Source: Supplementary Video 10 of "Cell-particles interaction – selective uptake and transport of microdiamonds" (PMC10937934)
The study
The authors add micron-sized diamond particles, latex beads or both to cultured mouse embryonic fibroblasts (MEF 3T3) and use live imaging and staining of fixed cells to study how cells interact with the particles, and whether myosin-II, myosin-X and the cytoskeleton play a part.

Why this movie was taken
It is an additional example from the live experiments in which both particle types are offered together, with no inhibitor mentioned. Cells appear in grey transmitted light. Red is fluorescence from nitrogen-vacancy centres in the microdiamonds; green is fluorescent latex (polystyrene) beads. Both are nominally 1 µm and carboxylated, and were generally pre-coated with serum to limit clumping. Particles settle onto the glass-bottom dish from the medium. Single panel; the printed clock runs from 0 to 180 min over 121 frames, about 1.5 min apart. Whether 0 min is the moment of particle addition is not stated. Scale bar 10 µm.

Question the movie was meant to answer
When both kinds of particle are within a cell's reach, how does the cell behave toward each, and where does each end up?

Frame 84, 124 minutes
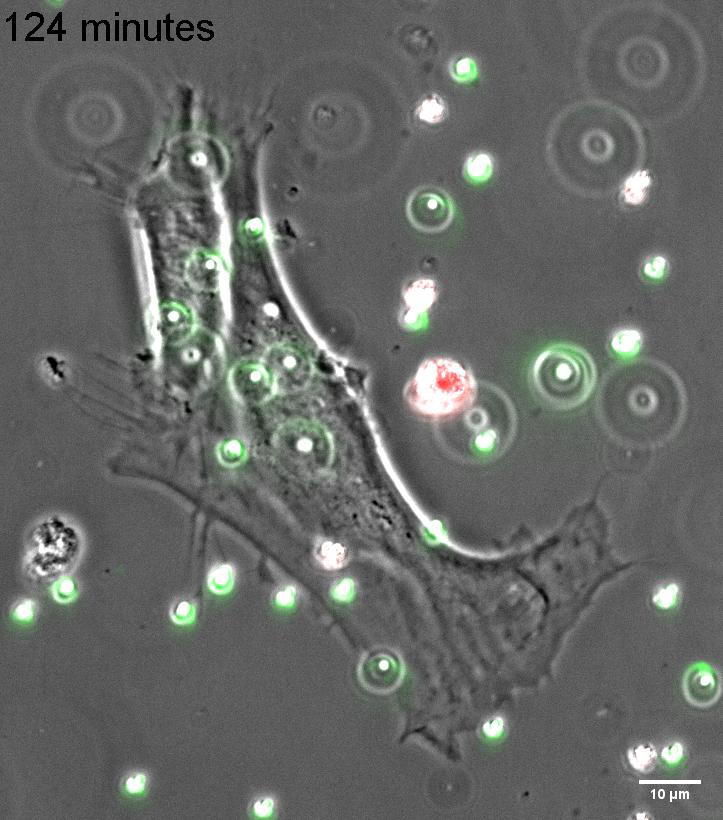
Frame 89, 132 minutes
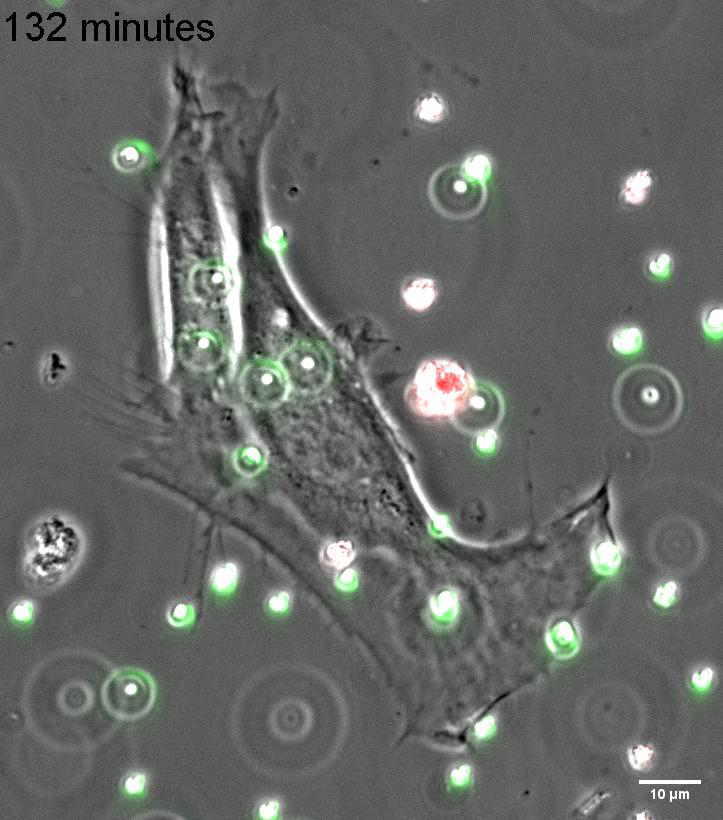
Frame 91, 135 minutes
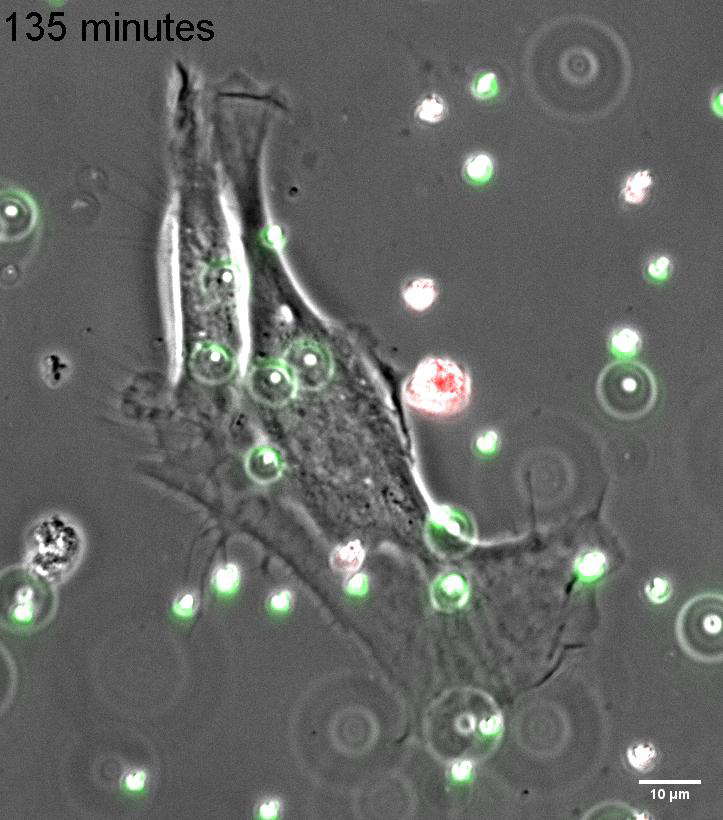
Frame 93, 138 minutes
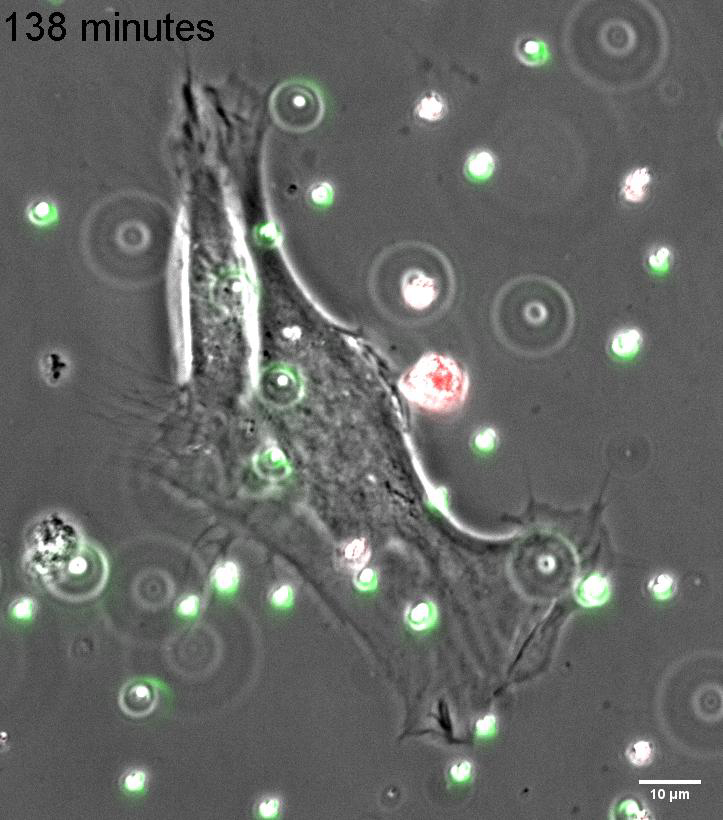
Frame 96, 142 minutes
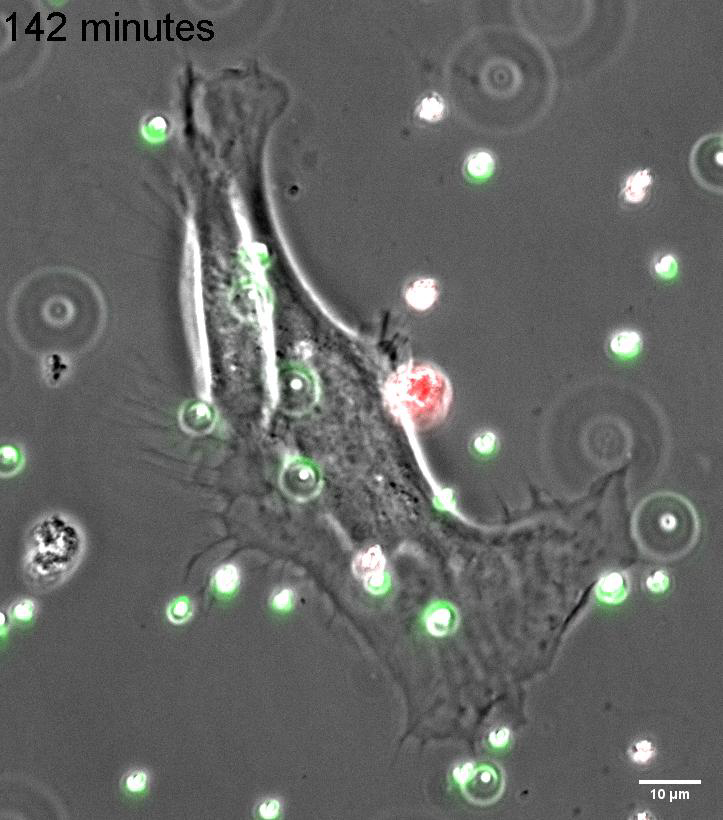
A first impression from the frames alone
A quiet contractile edge becomes protrusive only at the stretch facing the diamonds, before any obvious contact. For about two hours the middle of the concave edge is smooth and makes no sustained ruffles; the forked process arose near its lower end. From about 120-124 min spikes, a fold and a kink appear roughly opposite the large clump while a gap still separates them. Ruffling then persists beside the clumps until the end, while neighbouring stretches of the edge stay smooth. Tensioned concave edges normally suppress protrusion (established knowledge). A local switch in front of the cargo could reflect unresolved filopodial contact, a local drop in tension, or chance. The background does not predict protrusion aimed at a diamond.

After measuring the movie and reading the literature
Edge ruffle near diamonds accompanies whole-cell shift
In the one cell filmed, a smooth edge starts ruffling near two diamond clumps before any visible contact, but the cell body starts moving that way at the same moment and part of its far side was probably already retracting, so the movie does not show that the diamonds caused it.

The tests that would settle cause could not be run: there is one cell and one onset event, no comparison cell without a neighbour, and no marker for filopodia, tension or Rac. What follows separates what is seen from what is inferred.

The observation is real in this 1 of 1 cell. The middle of the concave edge is smooth for two hours, and the ruffle count is essentially zero from frame 33 to frame 80. It then rises abruptly: a tiny spike at frame 80, two spikes at 81, a fold and kink by 82-84. The lower of the first spikes lies within about 1 µm of the edge point nearest the large clump, with a 9.5 µm gap remaining. Ruffles may reach the clump around frame 86, and the clump is pulled at frames 94-97. 'Only' is too strong: by frame 87 activity had spread to the lower side, although the upper stretch stayed quiet.

The suggestion that the diamonds set off the switch is weaker. In frames 1-10 the same edge was nearer the clump, 6.8 µm, and did not ruffle. The cell body, nearly still until frame 80, then moved right by about 12 µm in 36 minutes, so the ruffle coincides with a whole-cell shift. Part of the left margin began to withdraw around frame 70 in two kymographs, with apparent retraction fibres by frames 74-80. However, line tracking at rows 430 and 480, the row 490 kymograph and the left-area measure showed no retraction before onset, so a rear-first order is not secure. Repolarising away from a neighbour is known fibroblast behaviour, and one lay along the left flank, but this trigger is untested and contact began long before.

Location adds little: about 54% of tracked rows face a clump, and a process grew from the lower part of this edge earlier with no diamond opposite. In the latex-only movie a smooth edge became wavy without diamonds, though a latex bead had sat there. In Video 2 the diamond is reached from an already active corner. The switch repeats in 0 of 5 other movies opened, two of which could not test it.

The authors already show this sequence: Supplementary Fig. 3 has no visible protrusions towards the cluster at first and protrusions to it 20 minutes later, read as active targeting. What is added is a caution for this one example: a shift of the whole cell, with collection on contact, explains it at least as well. Comparing sites of new fronts with particle positions across many cells, with and without neighbours, would test it.

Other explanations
1. Chance site on an edge becoming active, about 20%. FOR: 54% of rows face a clump; a process grew from the lower part of the same edge around frames 28-33 with no diamond opposite; the latex-only Video 7 edge went from smooth to wavy over frames ~29-39 (by eye). AGAINST: abrupt onset coincident with body movement.
2. Contact through an unseen filopodium, then reinforcement, about 14%. FOR: filopodia reach diamonds in Video 1 and in the Fig. 1 text; the frame 81 spike is about 5 µm long by eye in a 9.5 µm gap. AGAINST: no contact response earlier when the gap was 6.8 µm; body moves at the same time.
3. Contact-free sensing of the diamonds, about 6%. FOR: location only. AGAINST: 2 h of exposure and a closer approach without response.
4. Latex bead or debris touching the edge, about 3%. Beads pass and sit on the cell at frames 79-83, but none is seen at the first spike sites in frames 80-82.
5. Imaging artefact (drift, focus, splice): not supported; clump stationary and frames continuous.

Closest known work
PMC10937934 (source, opened): nearest; same event in Supplementary Fig. 3, read as targeted search. Left as new: only onset timing, the gap history and the coincident body movement, in one cell.
PMC4761371 (review, opened at keywords): contact inhibition of locomotion; after cell-cell contact cells repolarise and form new protrusions away from it. Same: a neighbour on one flank and protrusion on the other. Differs: no particles, and the trigger here is untested.
PMC5863766 (opened at keywords): cells polarise front-first (attractant) or rear-first (repellent). Same question of order. Differs: Dictyostelium, seconds timescale; the order here is not secure.
PMC3914813 (abstract only): lamellipodia form and retract incessantly in all directions.
PMC7835802 (search result only, not opened): fibroblast-microsphere interaction.
Two searches for non-contact protrusion towards particles or concave-edge suppression returned nothing closer in the titles and openings shown.

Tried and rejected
A first ruffle map with a fixed grey threshold was swamped by the halo's dark fringe and was replaced by a baseline-subtracted one. Left-margin line tracking jumped between lines, and the left textured area was confounded by beads and the neighbour; neither supports early retraction, and both are reported as evidence against it. Patch registration of 'fixed' diamonds was noisy owing to floating beads. A many-cell enrichment test cannot be run on one cell.

